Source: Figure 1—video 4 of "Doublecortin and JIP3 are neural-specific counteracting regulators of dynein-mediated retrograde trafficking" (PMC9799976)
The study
The authors ask whether the microtubule-binding protein doublecortin (DCX), mutated in human lissencephaly, affects transport by the motor dynein. They film fluorescent cargo and motor proteins in the axons of cultured mouse cortical neurons with and without DCX, and also study purified proteins.

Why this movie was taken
It shows a neuron from a Dcx-/y (DCX knockout) mouse; a separate movie shows a wild-type neuron. Dissociated cortical neurons from newborn pups were transfected on day 6 in culture with TrkB-RFP and imaged live on day 8. TrkB is a neurotrophin receptor; earlier work showed that dynein carries it towards the cell body. The single greyscale panel should be the TrkB-RFP signal, brighter where there is more TrkB. The methods give one image every 3 s on an epifluorescence microscope at 37°C, with runs measured over 180 s; the file has about 60 distinct frames. No clock, scale bar or label is visible, and the direction of the cell body is not marked.

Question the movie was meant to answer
In a neuron lacking DCX, do TrkB particles move, and if so in which direction, how far and how fast?

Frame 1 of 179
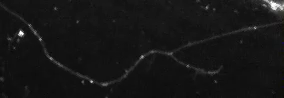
This neuron, which lacks DCX, is carrying the neurotrophin receptor TrkB along a thin axon that forks. In axons generally, microtubules point their plus ends away from the cell body. Kinesins therefore carry newly made TrkB vesicles outward, while dynein with dynactin hauls receptor-bearing endosomes back, bringing survival and growth signals to the soma. Both motors can sit on one cargo, so its net movement reflects which motors are engaged and how long they stay on the track. DCX binds the microtubule lattice, where it could alter how motors attach or walk; the knockout asks what dynein-driven cargo does without it.

At the start, TrkB-RFP is spread faintly along the whole axon, probably as receptor in the plasma membrane and in carriers too small or dim to resolve. Brighter puncta stand out against it, spaced along the main shaft and on both branches, including one just before the fork; these are probably vesicles or endosomes, perhaps clustered. The shorter branch ends in a hooked tip, so that end is probably distal, but either of the other two arms could lead to the soma. One frame cannot separate moving cargo from parked cargo, and without that landmark, direction cannot yet be called retrograde or anterograde.

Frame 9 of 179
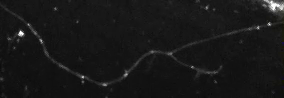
TrkB carriers are moving without DCX, and both individual runs and pauses are visible. On the shaft, the bright punctum just before the fork disappears as one appears well down the shaft. If this is one carrier, it made a fast run away from the fork, then slowed and stalled beside a small side protrusion. Two other shaft puncta creep the same way. The one near the bend steps back briefly before resuming, as expected when opposing motors compete or a carrier loosens and re-engages. The farther one vanishes from the shaft's sharp elbow as the spot ahead of it brightens and lengthens, so its creep probably turned into a run within one image. The punctum at the bottom of the bend stays put, perhaps tethered or lodged at a swelling.

On the short branch, a punctum advances steadily toward the hooked tip, probably kinesin-driven if that end is distal. On the long branch, a second punctum appears near the far end and only shuffles, while its neighbour drifts slightly away from the fork. The shaft runs would be retrograde, and probably dynein-driven, only if the soma lies at that end, which is still unknown.

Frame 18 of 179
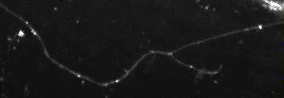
Most TrkB carriers on the shaft travel away from the fork in short hops at different moments, so each probably runs when its own motors engage, but a faint one now seems to go the other way. The carrier stalled beside the side protrusion waits there, then jumps toward the bottom of the bend and pauses again, so its stall was temporary. As it pauses, faint TrkB stretches off the bend bottom and reaches the gap just below it, probably a dim carrier heading toward the fork. The next carrier out takes a short step, then stops. The one higher on the shaft creeps, then makes a longer run into a fainter TrkB patch.

On the long branch, two puncta give way to one brighter spot: the farther carrier probably moved toward the fork and now overlaps its neighbour, either fused or just unresolved. The short-branch carrier has stopped advancing and slips back slightly.

Inward motion on the long branch matches most of the shaft traffic and would be retrograde if the shaft leads to the soma. However, the bright mass near the long branch could be a cell body, which would reverse that reading.

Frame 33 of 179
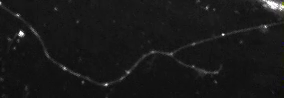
Two TrkB carriers that had shared one spot on the long branch separate, which rules out a permanent merger. The bright spot waits, stretches, then splits: one carrier makes a fast, almost unbroken run toward the fork, covering over a third of the distance there, while the other stays behind. The leaving carrier's motors probably engaged together, whereas its neighbour remained tethered or without enough active motors. A faint patch of TrkB beside the one left behind may be a small membrane protrusion. A dimmer carrier ahead pauses, then also runs toward the fork.

Shaft traffic now clearly runs both ways without DCX. Near the bottom of the bend, dim TrkB emerges on the fork side of the bright carrier and advances as two faint spots, the first reaching the side protrusion. The bright carrier steps back once, then continues outward to the bottom of the bend. Carriers with opposite motors engaged probably passed each other here, although a cluster splitting under opposing pulls could look the same. Farther out, the leading carrier runs to the edge of view while another hops and stalls. The short-branch carrier barely moves.

Motors therefore sustain long runs, but whether these are retrograde still depends on the unseen soma.

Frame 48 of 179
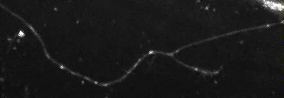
The branch-to-shaft route is continuous for dynein or kinesin, even without DCX. The bright TrkB carrier runs down the long branch, crosses the fork and reaches the crest of the shaft within about 15 s if images are 3 s apart. Its motors evidently stay engaged, or re-engage quickly, where microtubules from the arms meet. The dimmer carrier that ran ahead is lost as the bright one comes up, and a dim one then follows it, nearly catches up and slows short of the fork. It was probably overtaken, so neighbours on one route move independently. The carrier at the branch's far end remains parked.

On the shaft, the two faint carriers keep climbing from the side protrusion to just below the crest, straight toward the oncoming bright one. A third faint carrier turns up on the far shaft and also travels toward the fork as the leading one leaves view, so opposing motors work along much of the shaft. Between them, the carrier at the bottom of the bend hops away from the fork, then dithers; the next barely shifts. On the short branch, a membrane veil beyond the carrier has collapsed, and the carrier creeps toward the hooked tip.

Passage through the fork fits retrograde flow toward a soma beyond the shaft, but does not prove it.

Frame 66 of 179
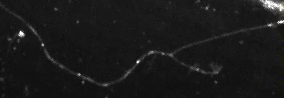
The short branch behaves like an axon ending with a growth cone: its hooked tip spreads a faint TrkB-bearing veil that widens over about 15 s, with smaller ruffles beside the branch's nearly stationary carrier. This is probably actin-driven membrane protrusion, and it strengthens the view that this tip is distal.

On the shaft, oppositely moving carriers meet at two places and traffic continues both ways. At the crest, the dim carriers climbing from the bend reach the bright one, just as another dim one probably arrives from the long branch. The bright one creeps on away from the fork, TrkB stays brighter at the crest, so one cargo probably parks there, and a dim carrier comes out toward the junction. At the far elbow, the faint fork-bound carrier overlaps an outgoing one for a single image; a bright spot then leaves outward and a faint one stays on the fork side, so they most likely passed. Opposing motors can therefore share a narrow axon, perhaps on separate microtubules. Another carrier sits beyond the bottom of the bend, then runs abruptly away from the fork.

On the long branch, a carrier enters from the far end, reaches the parked one and stalls there; then a brighter carrier or cluster arrives behind. Inward supply therefore continues, but its retrograde identity remains unproven.

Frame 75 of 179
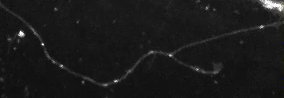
Without DCX, the motors on TrkB carriers can keep a cargo running without a visible stop. The carrier that had been creeping off the crest now descends almost to the bottom of the bend, taking a longer step in each image. The carrier beyond the bend also speeds up away from the fork. More motors may be engaging on each cargo, or their drag or tethering may be easing. Farther along, a carrier appears to step away from the fork, pause, then return to its starting point, probably through competition between opposing motors. The faint fork-bound carrier from the elbow stays between these two and only edges toward the fork.

On the long branch, the parking site finally empties as a bright carrier moves toward the fork. It could be the long-parked cargo or a newcomer that joined it, since spots come and go beside it at the edge of view. The dim carrier that came off the crest steps into the fork and waits there, where the junction has brightened.

The short-branch carrier stays put while the growth-cone-like veil becomes more compact. The soma's direction remains unresolved.

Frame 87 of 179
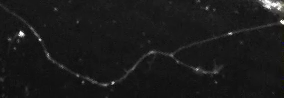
Pausing, not a blocked track, now limits most TrkB traffic. On the long branch, the bright carrier creeps, sits for about 3 s, then runs steadily toward the fork, so its motors probably stayed partly engaged or re-engaged after a tether let go. A very bright carrier or cluster arrives behind it and waits at the edge of view.

After waiting about 12 s at the fork, the dim carrier from the crest probably enters the short branch, where a dim spot appears as the junction fades and inches toward the growth cone. If kinesin drives it from crest to tip, the shaft would be the soma side and the main flow down the shaft retrograde. However, its long wait leaves room for a motor switch at the fork, so this is only a lean.

On the shaft, the carrier from the crest stalls just before the bottom of the bend. The one beyond hops away from the fork in several steps and passes the faint fork-bound carrier. That carrier then probably makes a longer run toward the fork, because a dim spot appears closer to the bend as it vanishes. The farthest carrier steps once, then parks.

The growth cone's veil gives way to spiky, filopodium-like projections, consistent with actin remodelling.

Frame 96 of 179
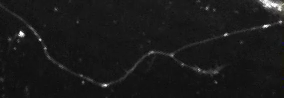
A bright TrkB cluster at the far end of the long branch breaks up, as one did earlier at this site. After waiting and stretching along the axon, it releases its brightest part in a fast run toward the fork, while a dimmer spot stays behind. Its parts probably differ in engaged motors or tethering, and such release shows that inward supply continues without DCX. The carrier ahead steps inward, then pauses and slips slightly back.

On the shaft, the carrier that had stalled short of the bend steps into its bottom and joins the TrkB there. From the other side, the faint fork-bound carrier keeps coming until it touches that cluster. A dim spot then lies farther out again, so the carrier probably reversed on meeting the parked cargo, or it stayed and another was released. Farther on, one carrier waits and steps outward; the next stays parked.

The dim short-branch carrier keeps creeping toward the growth cone, supporting outward delivery, while the cone extends a thin forward projection. The soma remains unlocated.

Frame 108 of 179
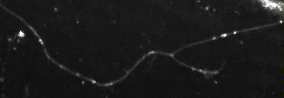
A resting TrkB cluster pulls apart in opposite directions, further evidence that both motor polarities work on this shaft without DCX. The bright spot at the bottom of the bend holds still, lengthens into two, then sends its brighter part away from the fork and a dimmer part toward it. Separate neighbouring carriers, or fission under opposing pulls, could explain this; either way, the earlier joining was not lasting fusion. Farther along, a carrier shifts back and forth before closing on its parked neighbour.

On the long branch, the bright carrier keeps running in toward the fork, with a dimmer one close behind that then stalls. The leader steps back, advances, seems to back into the bright carrier, then reappears ahead, although the two could have exchanged.

The dim short-branch carrier advances almost to its slower neighbour, again probably by kinesin, while the growth cone's forward projection thins and bends. The soma is still unidentified.

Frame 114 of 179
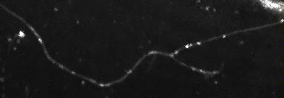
Three TrkB carriers run down the long branch as a loose convoy, each covering roughly a third of it toward the fork in about 6 s and the leader almost reaching the junction. Their similar strides suggest similar motor engagement, perhaps with brief linkage between neighbours, so DCX is not needed for fast, coordinated-looking runs. The bright carrier then shows a small satellite, consistent with a cluster loosening. Another spot appears well behind the convoy: the last carrier may have slipped back while the cluster broke apart, or a newcomer may have run in very fast from the far end, where a spot remains.

On the shaft, the brighter carrier reverses and returns to the bottom of the bend, while the dimmer one speeds up toward the fork. This supports opposing motors sharing a cargo or taking turns, and shows that the earlier split did not fix either carrier's course. A faint carrier beyond the bend shifts toward the fork and then away; those farther out stay parked.

The short-branch carriers and growth cone barely change. The soma remains unidentified.

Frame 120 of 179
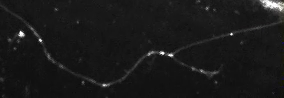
The bunched TrkB carriers pile up at the fork and begin to pass through into the shaft, so without DCX the junction holds cargo but does not block it. The leader reaches the fork while the bright carrier, its satellite and probably the one behind close into an unresolved cluster. About 3 s later, the cluster has spread out, leaving one bright spot at the fork and another on the shaft. None visibly enters the short branch, so their motors probably favour this route, perhaps following microtubule polarity.

A dimmer carrier climbs the shaft the opposite way to just below the crest, supporting opposing motors on that segment, although the last spot there could be the leader. Beyond the bend, a faint carrier probably runs away from the fork past a stationary neighbour.

The trailing long-branch carrier waits, then slips back as the far-end spot vanishes, probably leaving view; two very fast inward runs seem less likely. The growth cone and short-branch carriers barely change, and the soma remains unidentified.

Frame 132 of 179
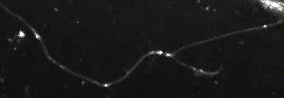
Both transport directions now operate on the long branch without DCX. The waiting TrkB carrier runs away from the fork in a long step, while another enters from the far end, perhaps the one that recently left view. About 3 s later they meet as a brighter doublet, then a single spot remains slightly nearer the fork. They probably passed and one left, or the newcomer was turned back; either way, opposing motors, probably dynein and kinesin, share this branch.

At the fork, one carrier closes on its shaft neighbour, then a spot reappears at the junction before both edge down the shaft. These carriers linger for about 12 s, although the bright carrier of the earlier run crossed the same junction without a visible stop, so the delay probably lies with the cargoes or their crowding.

On the far shaft, the parked carrier brightens, probably as the faint outgoing carrier reaches it, and moves away from the fork, while the carrier at the bottom of the bend hardly moves. The growth cone's veil retracts at the hook as a faint patch appears beside the short-branch carriers, probably local membrane remodelling. The soma remains unidentified.

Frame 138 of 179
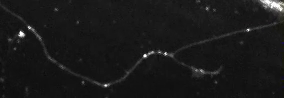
The jam just past the fork is loosening carrier by carrier, so TrkB cargo without DCX can resume movement after a long wait. The bright carrier steps down the shaft, leaving a dim spot in its old place. It brightens as it reaches the faint TrkB at the crest, then emerges beyond it while dimmer spots stay behind. It probably overtook a parked carrier, although a cluster shedding pieces could look similar. Its neighbour clears the junction with one short step, then stalls, so track-wide blockage is unlikely.

On the long branch, the remaining carrier makes one long step toward the fork, then a short one, which favours the newcomer having kept its inward course after the meeting. On the far shaft, the bright spot stretches and its front part pulls away from the fork.

The carrier at the bend stays parked. Beside the short-branch carriers, the faint membrane patch widens into a small veil, probably a lamellipodium driven by actin. The soma remains unidentified.

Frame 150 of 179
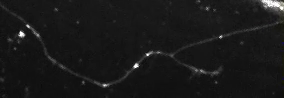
The traffic jam at the crest now drains down the shaft as successive TrkB carriers move away from the fork, so the waiting cargo there still had usable motors without DCX. The bright carrier takes one long step, then almost stops for about 6 s. A dimmer carrier leaves the crest and closes on it: the bright spot lengthens, then becomes one larger spot, probably by overlap or brief docking rather than fusion. Behind them, the carrier stalled near the fork catches its neighbour, and their TrkB shifts over the crest. A dim spot then reappears nearer the fork, perhaps one that stepped back.

On the long branch, the carrier keeps heading inward, but each step is shorter. Its motors may be disengaging, or an opposing motor or tether may be adding drag.

The bend carrier stays parked, while the farthest one waits, then edges outward. The small veil beside the short-branch carriers retracts as the hooked tip spreads again, consistent with local actin turnover. The soma remains unidentified.

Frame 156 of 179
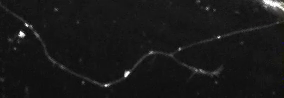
TrkB cargo without DCX now crosses the fork from the shaft into the long branch, so this junction carries traffic both ways. The dim spot left between the crest and the fork vanishes as a similar one appears just inside the long branch, then moves farther in. It is probably the same carrier, which supports the earlier suspicion of a step back; a motor opposing the one that drives most shaft cargo probably took over. It bypasses the short branch, so outgoing cargo can use either arm.

On the shaft, the carrier at the crest runs down and catches the bright cluster, forming a chain that, about 3 s later, is one compact spot well down toward the bend. Joining did not stall this group: the carriers are probably linked, or run close together on neighbouring tracks.

Farther out, a dim carrier seems to close on the nearly parked one. The long-branch carrier has almost stopped. The growth cone fans out and a filopodium beside the short-branch carriers lengthens, probably by actin polymerization. The soma remains unidentified.

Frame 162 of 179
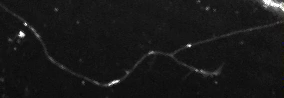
TrkB carriers moving in opposite directions meet at two places, on the long branch and on the shaft, so without DCX both motor polarities are active at the same time on short stretches of axon. On the long branch, the carrier that had almost stopped makes a long step toward the fork, then a shorter one, so its slowing was only a pause. The carrier that crossed from the shaft keeps edging outward, and about 6 s later the two share one brighter spot, probably overlapping or docked.

On the shaft, the compact group beside the side protrusion resolves into two carriers that descend toward the bend, so it had not fused. The long-parked bend carrier creeps toward the fork as they approach, and the three form one elongated chain. Its tether probably loosened, or a motor opposing theirs engaged. Their departure leaves faint TrkB on the protrusion, probably in its membrane.

The farthest carrier edges outward, and the growth cone's fan narrows. The soma remains unidentified.

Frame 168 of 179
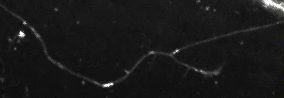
Shared cargo on the long branch ends up moving inward, so without DCX a meeting of opposing carriers can end with the inward motor winning. The merged TrkB spot separates: a dim carrier appears close to the fork while the bright one waits. About 3 s later the bright one makes a long step after it, and the two sit as a doublet just outside the junction. The outgoing carrier probably reversed, by switching motors or being towed. The dim spot could instead be a newcomer from the fork, but nothing obvious remains farther out.

On the shaft, the three-carrier chain shortens and creeps together through the bottom of the bend, away from the fork. The bend carrier's move toward the fork was therefore brief. The group is slower than its members' earlier runs, perhaps because of tethering or an opposing motor.

The farthest carrier edges outward, the short-branch carriers barely move, and the filopodium beside them swings. The soma remains unidentified.

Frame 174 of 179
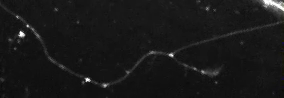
The TrkB chain in the bend breaks up, probably because its carriers differed in motor engagement or tethering, so without DCX a slow group can still release a fast runner. Its three spots first separate, with the brightest in front. About 3 s later a large bright spot, probably the leader plus the middle carrier, has run well away from the fork, while a dimmer one stays at the bottom of the bend.

The farthest spot also splits: over about 6 s one part steps steadily away from the fork, while the other shifts less than half as far toward it. Opposing motors, or an outward motor on one carrier and a slack tether on the other, probably separated two overlapping cargoes or divided one.

The doublet runs in and closes into one bright spot at the fork, where it stops, so its inward run ends at the same junction that held the earlier carriers. No clear carrier remains on the long branch, so inward supply has paused. The growth cone's veil widens as the nearby filopodium fades. The soma remains unidentified.

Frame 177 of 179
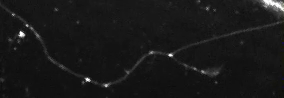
Over roughly the last 3 s, most TrkB carriers pause while one keeps running, so transport without DCX still depends on each cargo's own motors. The outermost shaft carrier takes another step away from the fork, widening its gap from the one it recently separated from. That partner has stopped moving toward the fork and barely shifts, so any opposing pull on it was brief.

The large bright carrier that ran out of the bend now sits still; its motors have probably disengaged or met a tether or an opposing motor. The dimmer one it left behind, at most, edges toward the fork. The carrier at the junction also waits, and no new cargo is obvious on the long branch. The short-branch carriers stay put as the growth cone's veil changes slightly.

Overall, TrkB moves both ways without DCX, with most long runs going from the long branch down the shaft. Without the soma's position, these cannot be assigned to dynein, and only comparison with wild-type axons can show what DCX changes.

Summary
The axon moves TrkB carriers in runs broken by pauses, as expected when kinesin and dynein engage and release on shared cargo. Times assume one image every 3 s, making frame numbers roughly seconds. Most bright carriers hop down the shaft away from the fork from the start. By about 18–33 s dimmer ones already run the other way from the bend, and they reach the crest near the fork by about 54 s; another travels fork-ward along the far shaft at 39–93 s. Opposite carriers meet and apparently pass at about 60 and 78 s. At about 33–48 s, a carrier runs down the long branch, through the fork and onto the shaft. A dim carrier probably goes from the crest to the fork, waits about 12 s and enters the short branch (60–87). At about 108 s a resting cluster at the bend separates in opposite directions. At 108–114 s a loose convoy runs down the long branch, gathers near the fork for about 12 s or more, and drains down the shaft by about 160 s. Carriers there chain together, then break up by 174 s. Cargo also enters the long branch from the shaft at about 153–156 s. By 177 s most carriers are paused. The short branch's tip spreads and retracts, and veils and a filopodium come and go beside its carriers, probably through actin turnover.

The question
This movie answers the question partly. TrkB particles clearly move without DCX, in both directions, with most bright, long runs going from the long branch into the shaft (frames 33–48, 108–120, 150–162). Opposite movement, mostly by dimmer carriers, appears at frames 24–54, 39–93, 108–120 and 150–162. Distances vary from small back-and-forth shifts to passage through the fork. The fastest clear runs cover about a third of the long branch in 6 s, but without a scale bar, speed cannot be given in micrometres per second. The soma is not identified, so retrograde and anterograde cannot be firmly assigned. The dim carrier that went from crest to fork to growth cone leans toward the shaft being the soma side, which would make the main flow retrograde, but a motor switch at the fork could explain it too. In the paired wild-type neuron, the brighter TrkB puncta mostly drift one way in much shorter steps, about one and a half spot widths per image at most against about seven here. That hints at faster runs without DCX, but magnification is unknown and one neuron of each kind cannot establish it.

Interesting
First, carriers gather, move close together and separate again (frames 18–33, 57–66, 108–114, 150–174). Some pairs probably just pass on separate microtubules; others could be briefly tethered, or merely overlap beyond the microscope's resolution. I am confident that they separate, but not that they were linked. Two-colour TrkB labelling with super-resolution imaging would test this.

Second, most inward cargo passes from the long branch into the shaft, while the one probable entry to the short branch (frames 69–87) came from the shaft side, and some cargo waits near the fork (frames 69–81, 120–138). Microtubule polarity or local track organization may guide and delay it. I am moderately sure of the route but unsure of the cause. EB3 comets imaged with TrkB would reveal polarity and the soma's side, and more forks would show whether this is general.

Third, the short branch's tip remodels while nearby carriers hardly advance. Membrane protrusion there may not need immediate carrier arrival, although unresolved vesicles could contribute. My confidence is low to moderate. Imaging actin and TrkB together, then blocking kinesin acutely, would test it.

